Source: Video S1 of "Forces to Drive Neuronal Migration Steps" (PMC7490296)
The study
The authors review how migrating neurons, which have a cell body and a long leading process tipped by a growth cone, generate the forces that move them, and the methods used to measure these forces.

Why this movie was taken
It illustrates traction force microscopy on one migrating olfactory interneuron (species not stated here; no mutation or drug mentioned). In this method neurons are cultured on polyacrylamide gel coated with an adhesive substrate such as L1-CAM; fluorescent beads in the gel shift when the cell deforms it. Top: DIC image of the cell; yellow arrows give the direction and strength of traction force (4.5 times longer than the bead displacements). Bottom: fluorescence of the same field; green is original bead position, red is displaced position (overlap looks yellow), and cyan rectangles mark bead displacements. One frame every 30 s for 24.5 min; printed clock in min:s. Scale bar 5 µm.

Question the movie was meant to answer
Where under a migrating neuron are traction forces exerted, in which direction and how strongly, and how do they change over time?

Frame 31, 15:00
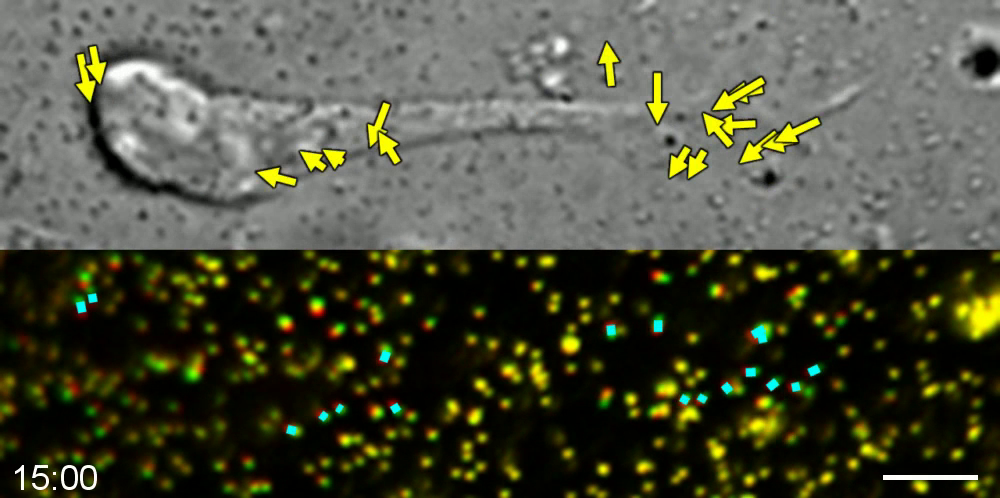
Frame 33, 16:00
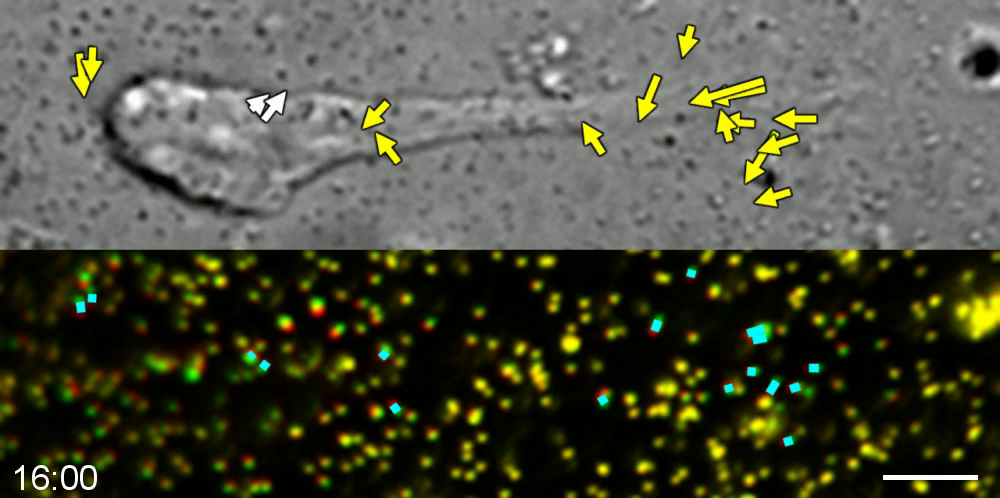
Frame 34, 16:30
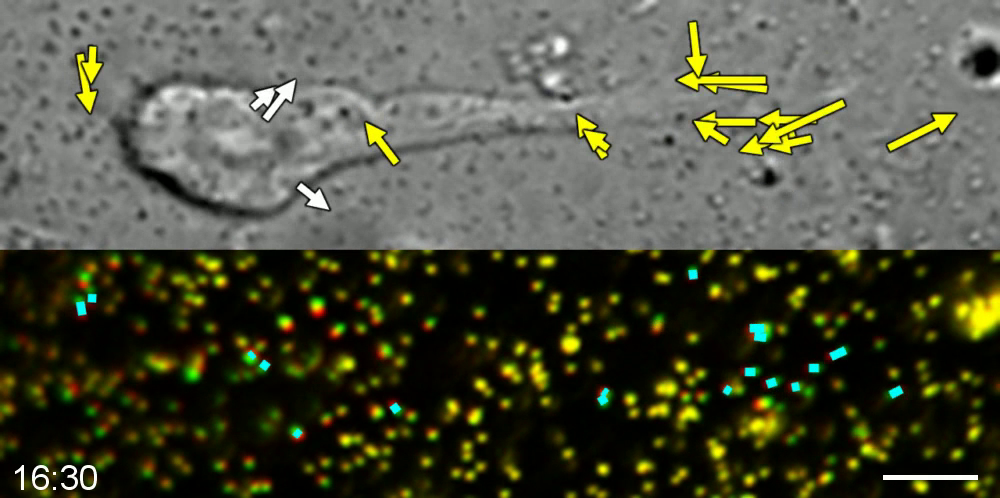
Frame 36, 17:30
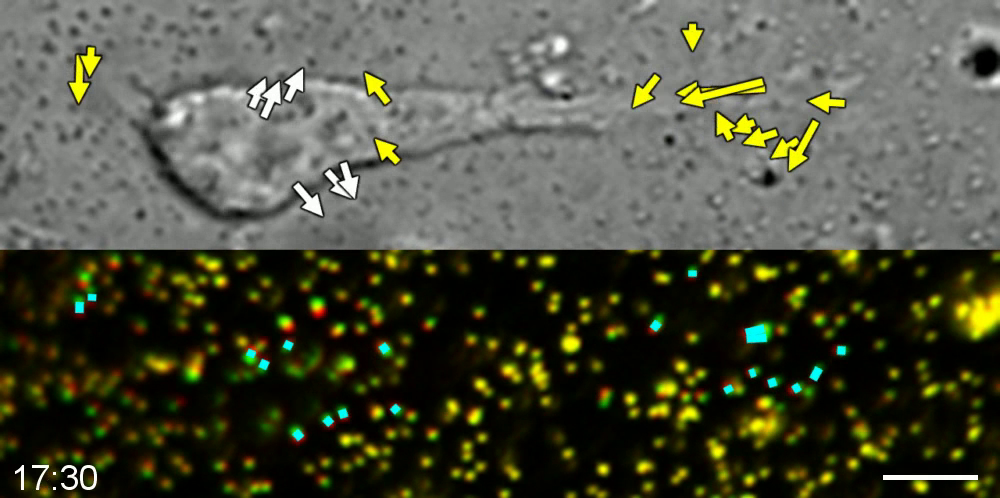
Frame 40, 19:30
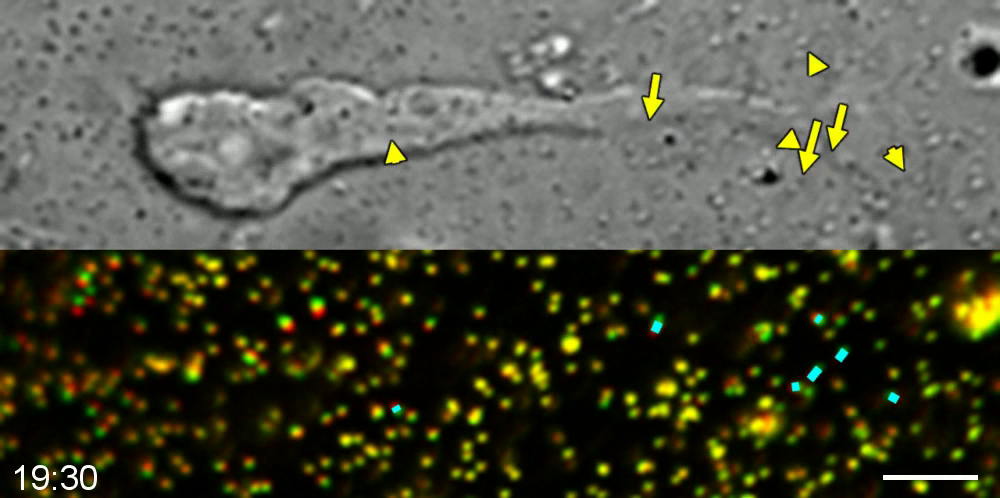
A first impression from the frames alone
Soma front flanks switch from gripping inward to pressing outward, and the outward state returns once. Seen: beads under the lower front flank are pulled inward until about 15:00, then displaced outward from about 16:30 to 18:30. The upper flank also points outward from 16:00. Outward vectors vanish by 19:00, return at 21:30-22:00 and are gone by 22:30-23:00. They are drawn in a separate style that the legend does not explain. Established: adherent cells usually pull substrate inward, and rear actomyosin is thought to drive nuclear advance in migrating neurons. Inference: a squeezed soma or nucleus becomes a wedge pressing on its surroundings, so somal traction has two modes rather than one. The background describes only traction in general, so a sign change at fixed beads deserves attention. One cell, and a two-dimensional gel, limit the claim.

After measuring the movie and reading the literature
Advancing nerve cell body shoves gel edges outward
In one migrating neuron, gel under the front edges of the cell body was pushed outward and forward when the body lurched ahead, reversing an earlier inward pull on the lower side, and a weaker outward push came back once when the rear of the cell moved forward again.

The cause cannot be tested in this movie: there is no nuclear or myosin label, no inhibitor, no vertical bead motion and no second cell. What follows is 1 cell with 2 outward episodes.

A migrating neuron moves in steps: the leading process reaches out, then the cell body jumps forward. The reader saw gel under the front of the cell body switch from being pulled inward to being pushed outward, twice. Tracking the beads confirms this. For 14.5 minutes the lower flank was held inward. Between 15:00 and 17:30 the lateral gap between flanks swung from about -7.5 to +11.6 px. All 5 beads marked by the authors ended outward; I measured a clear reversal at 3 of 5. Among all beads in the front-flank zone, 10 of 20 moved outward, 3 inward, and no far bead of 20 moved outward. The shift is thus real but confined to part of the edges. The return at 21:30-22:00 is smaller: 5 of 5 marked beads and 6 of 20 in the zone, 0 of 20 far. The outward state fades rather than vanishing between episodes, and most neck beads take no part (2 of 14 outward).

The reversal is already published. The source plots it in Figure 2B and reads it as gel deforming forward because the leading process pulls the soma. What the beads add is that at the edges the shift is nearly twice as large sideways, in opposite directions, as forward. Interior beads do move mainly forward, so the authors' reading holds for part of the field.

During the jump the rear advanced faster than the front. Afterwards rear recoil and renewed advance were matched by falls and rises of the outward push: r = 0.74-0.89 over 15 frames, best at zero lag. In the second episode 5 of 13 rear beads moved inward while front edges moved outward. This suggests a soma compressed from behind. Against it, the rear crept 48 px forward in frames 1-29 with no change in the flanks, and 4 of 14 later steps disagreed. Slow creep may not compress the soma; that is inference. 

Myosin squeezing, drawn in the review's Figure 3C and proposed later by the same group, is a candidate; the nucleus as wedge is untested; downward pressing is not excluded. The nearest outside result is nuclei pushing hydrogel walls sideways in confined cancer cells. The 2018 primary paper was not available, so the remaining novelty is modest and provisional.

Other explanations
1. Forward drag by a soma pulled by the leading process (the authors' reading), as sole cause: about 25%. For: interior soma beads move mainly forward and many follow rear position in the forward direction. Against: on the 5 marked edge beads the outward shift averages 5.2 px against 2.8 forward, in opposite directions on the two flanks, and the rear outruns the front.
2. Vertical loading: soma pulls up, later presses down; buried beads in a nearly incompressible gel would then shift outward. About 15%. Not excluded: no z data.
3. Release of inward grip and elastic return: about 5%. Against: overshoot past zero and a second outward rise not preceded by inward grip. Permanent gel deformation could explain the residue.
4. Reference offset, drift, focus or annotation artefact: about 5%. Against: still far beads, steady focus, constant reference, opposite motion of the flanks.

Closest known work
Nearest: PMC7490296 (source, opened): same cell, same reversal, described as forward deformation. Left as new: the edge-local outward component in opposite directions, one recurrence, and the link to rear position after translocation.
PMC11338266 (opened at passages): cancer-cell nuclei in soft hydrogel channels push walls perpendicular to travel, by bead displacement; differs in cell type, true confinement and a non-adhesive gel.
PMC11790904 (opened at passages): same group and cell type; tension and calcium trigger actomyosin contraction that pushes the nucleus forward; no somal force map in the passages read.
PMC7887597 (opened at passages): dividing cells push matrix outward through contraction at constant volume; different process.
PMC4289176 (opened at passages): granule-neuron soma slides past adhesions; no outward push in passages read.
Jiang 2015 and Umeshima 2019 not found; the review says Jiang failed to detect rear pushing in granule cells.

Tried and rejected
Went against the reading: no rear-gap link in frames 1-29 despite 48 px of rear advance; 3 of 20 (first) and 2 of 20 (second) front-flank beads move inward; interior beads move mainly forward; 4 of 14 steps disagree in sign. 
Methods dropped: soma outline by texture included background, so width was not used; arrow-direction reading failed for short arrows; dark-rim thresholding was noisy late, replaced by template registration. 
Artefacts tested and not supported: drift, focus, reference change, mask bias. A sham gap between far beads had isolated spikes up to 3.7 px at frames 21, 29, 31 and 41, outside the outward episodes.

